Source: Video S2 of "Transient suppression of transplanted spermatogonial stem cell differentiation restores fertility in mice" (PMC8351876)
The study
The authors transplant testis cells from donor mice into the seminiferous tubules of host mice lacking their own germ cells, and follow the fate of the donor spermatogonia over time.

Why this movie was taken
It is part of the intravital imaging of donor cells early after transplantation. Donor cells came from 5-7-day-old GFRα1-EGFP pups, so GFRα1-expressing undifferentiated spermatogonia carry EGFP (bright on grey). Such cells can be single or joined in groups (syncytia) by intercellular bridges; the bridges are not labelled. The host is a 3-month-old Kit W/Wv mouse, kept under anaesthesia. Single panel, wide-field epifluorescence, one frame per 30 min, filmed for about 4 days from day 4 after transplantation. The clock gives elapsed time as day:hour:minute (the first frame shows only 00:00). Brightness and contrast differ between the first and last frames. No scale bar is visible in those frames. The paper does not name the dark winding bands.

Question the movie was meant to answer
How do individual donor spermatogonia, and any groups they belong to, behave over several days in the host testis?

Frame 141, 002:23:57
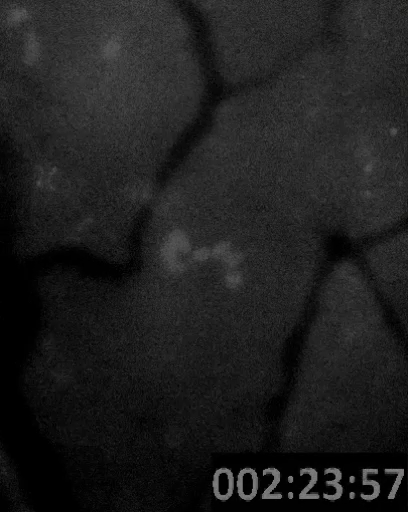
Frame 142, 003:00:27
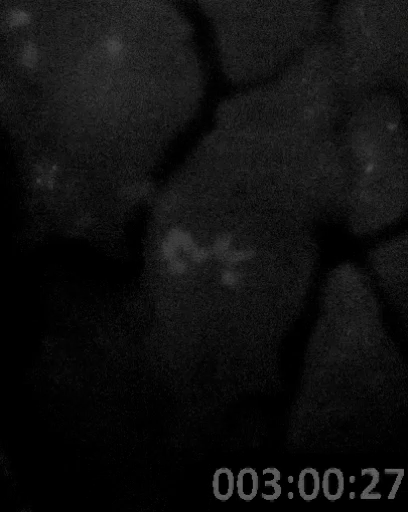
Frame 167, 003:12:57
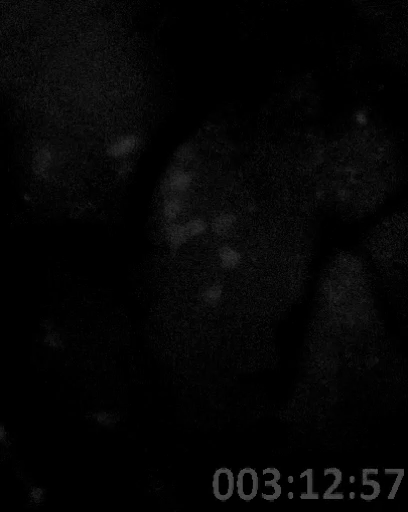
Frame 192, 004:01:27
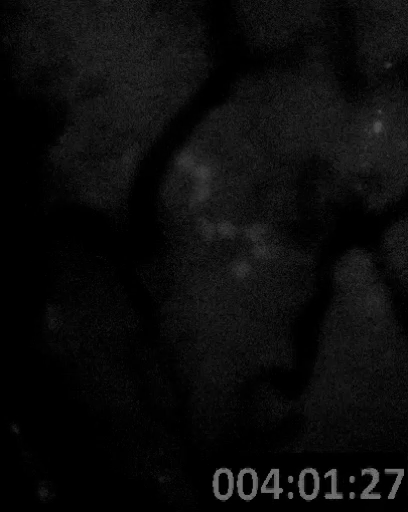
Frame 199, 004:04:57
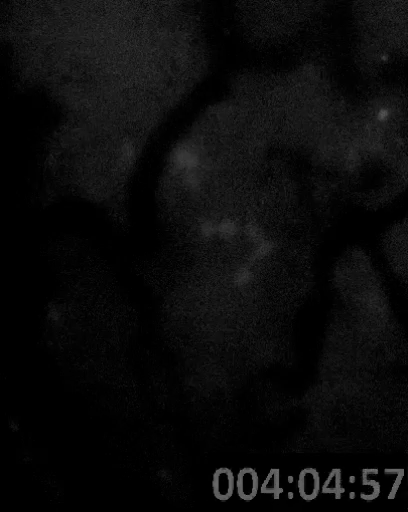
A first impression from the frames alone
An eight-cell donor group parts into unequal units of three and five, with a cell drawn out between them. Seen: a continuous arrangement of about eight bodies is reduced to three at the vessel and a bent chain of five. The notes record one cell stretched between the two parts and then rounded up on the chain side. The gap stays open to the end, about 3.5 h. Established: GFRα1-positive syncytia fragment in normal testis, and synchronous incomplete division gives powers of two. Inference: a 3+5 split is what breakage at one arbitrary bridge of an Aal-8 would give, whereas complete division would not produce it. This could return short fragments to the stem-cell pool in a nearly empty niche. Loss of adhesion between independent cells would look the same.

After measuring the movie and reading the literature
Late 3+5 gap, but earlier gaps closed
In the last three hours of filming, a chain of eight transplanted sperm stem cells shows a gap between three and five cells, but all three earlier wide gaps measured in the same chain closed again, so this film cannot show that the group broke apart.

Two tests that breakage needs cannot be run: no label shows a bridge, and the film stops before anyone could see whether the two parts rejoin. What follows is one chain in one movie.

The observation is real. Eight GFP-positive bodies can be followed as a chain, and in the last three hours a gap opens between cells 3 and 4. Their spacing rises from 24-29 px in frames 179-191 to 43-54 px in 193-199, and the signal between them falls close to background. Cell 4 is drawn out at frames 190-191 and rounds up on the five-cell side by 192. Vessel movement is a few pixels. The upper three blur together at the end, so that count relies on tracking.

The first reader did not mention what came before. The end cell stood 39-44 px away in frames 166-170 and was back at 20-22 px by 179-182. Link 3-4 itself stretched to 36-41 px in frames 170-177 and closed to 28 px by 179. The chain was then divided the other way, five above and three below, by 35-43 px in frames 179-188, and closed to 27-32 px. So 3 of 3 earlier wide gaps closed, and only the fourth was left unresolved.

Some measurements point the other way. The late gap is the longest: 6 of its 7 frames exceed 44 px, the earlier maximum. It is also darker than the earlier 3-4 and 5-6 gaps, and was not closing steadily at the end.

Scaled by eye to Fig 3B, the late gap is about 26-32 um. The authors deemed a bridge intact if cells remained within 30 um for more than 6 h; the gap straddles that distance for about half that time. In Video S3, which they do call fragmentation, a lone cell stays apart for about 9 h.

I favour a stretching syncytium (about 50%) over breakage (about 38%), with cells already unlinked a minor option. The cause is untested.

If it did break, little would be new. The source paper reports frequent fragmentation after transplantation and tabulates an unequal 1+7 split at TP90. Hara et al. 2014 modelled random bridge breakage as 'consistent with observation'. A 3+5 split at TP4 is not listed, and Fig 3B stops at 41 h. The useful lesson is limited: in this chain, gaps lasting hours closed again, so a gap at the end of a film is weak evidence of fragmentation.

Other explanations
1. True breakage of bridge 3-4 giving 3+5. About 38%. For: longest gap, dark, drawn-out cell then rounding on one side, frequent fragmentation after transplantation (fitted 1/(1.9 days) per bridge). Against: 3 of 3 earlier gaps closed, and it is too short to meet the authors' 6 h rule. If true, it is an expected random-bridge outcome.

2. The eight were already partly unlinked, and independent motile cells come and go. About 10%. For: gaps at three different links. Against: one chain order fits all sampled frames 168-199, and the paper gives the group an Apr to Aal-4 to Aal-8 origin. Cannot be excluded without a bridge label.

3. Focus, display or drift artefact. About 2%. Flanking cells stay visible, contrast was background-subtracted, and vessel shift is far below the opening.

4. Complete division giving unequal units. Under 1%: eight bodies before and after.

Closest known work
Nearest: PMC4010676 (Hara 2014, opened). Live imaging of GFRa1+ cells; bridges break at a constant rate per bridge, in a pattern 'set to occur randomly among the bridges... consistent with observation (Figure S3B)'. Same: breakage at an arbitrary bridge returning short units to the stem pool. Differs: not transplanted cells. Its Fig S3B could not be viewed.

PMC8351876 (source, opened): fragmentation after transplantation, including an unequal Aal-8 split (1+7, TP90). Differs: no 3+5, and the end of Video S2 is not described.

PMC3744460 (Iwamori 2013, opened): loss of JMJD3 increases stochastic bridge abscission. Same process, different context.

PMC12151898 (opened): states that short filming of aged testes could not tell close isolated cells from syncytia. Same limitation.

Left as new: at most a 3+5 example at TP4, unproven, and the repeated opening and closing of gaps in one Aal-8.

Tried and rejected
Automatic peak counting gave 9-15 peaks per frame because of background and a neighbouring cell, so the chain was hand-seeded; hand-seeding was not done blind. Mid-gap signal failed as a bridge test, since the 7-8 gap was about as dark (0.04-0.16) and later closed. An earlier draft called the 5-6 gap 'equally dark' as the late one; most frames are less dark (0.13-0.31), so that was withdrawn. Bodies crossing the vessel in frames 128-148 might mean exchange of members with another group; they were viewed but could not be assigned. S3's scale could not be fixed against Fig 3C, so it is given in pixels.

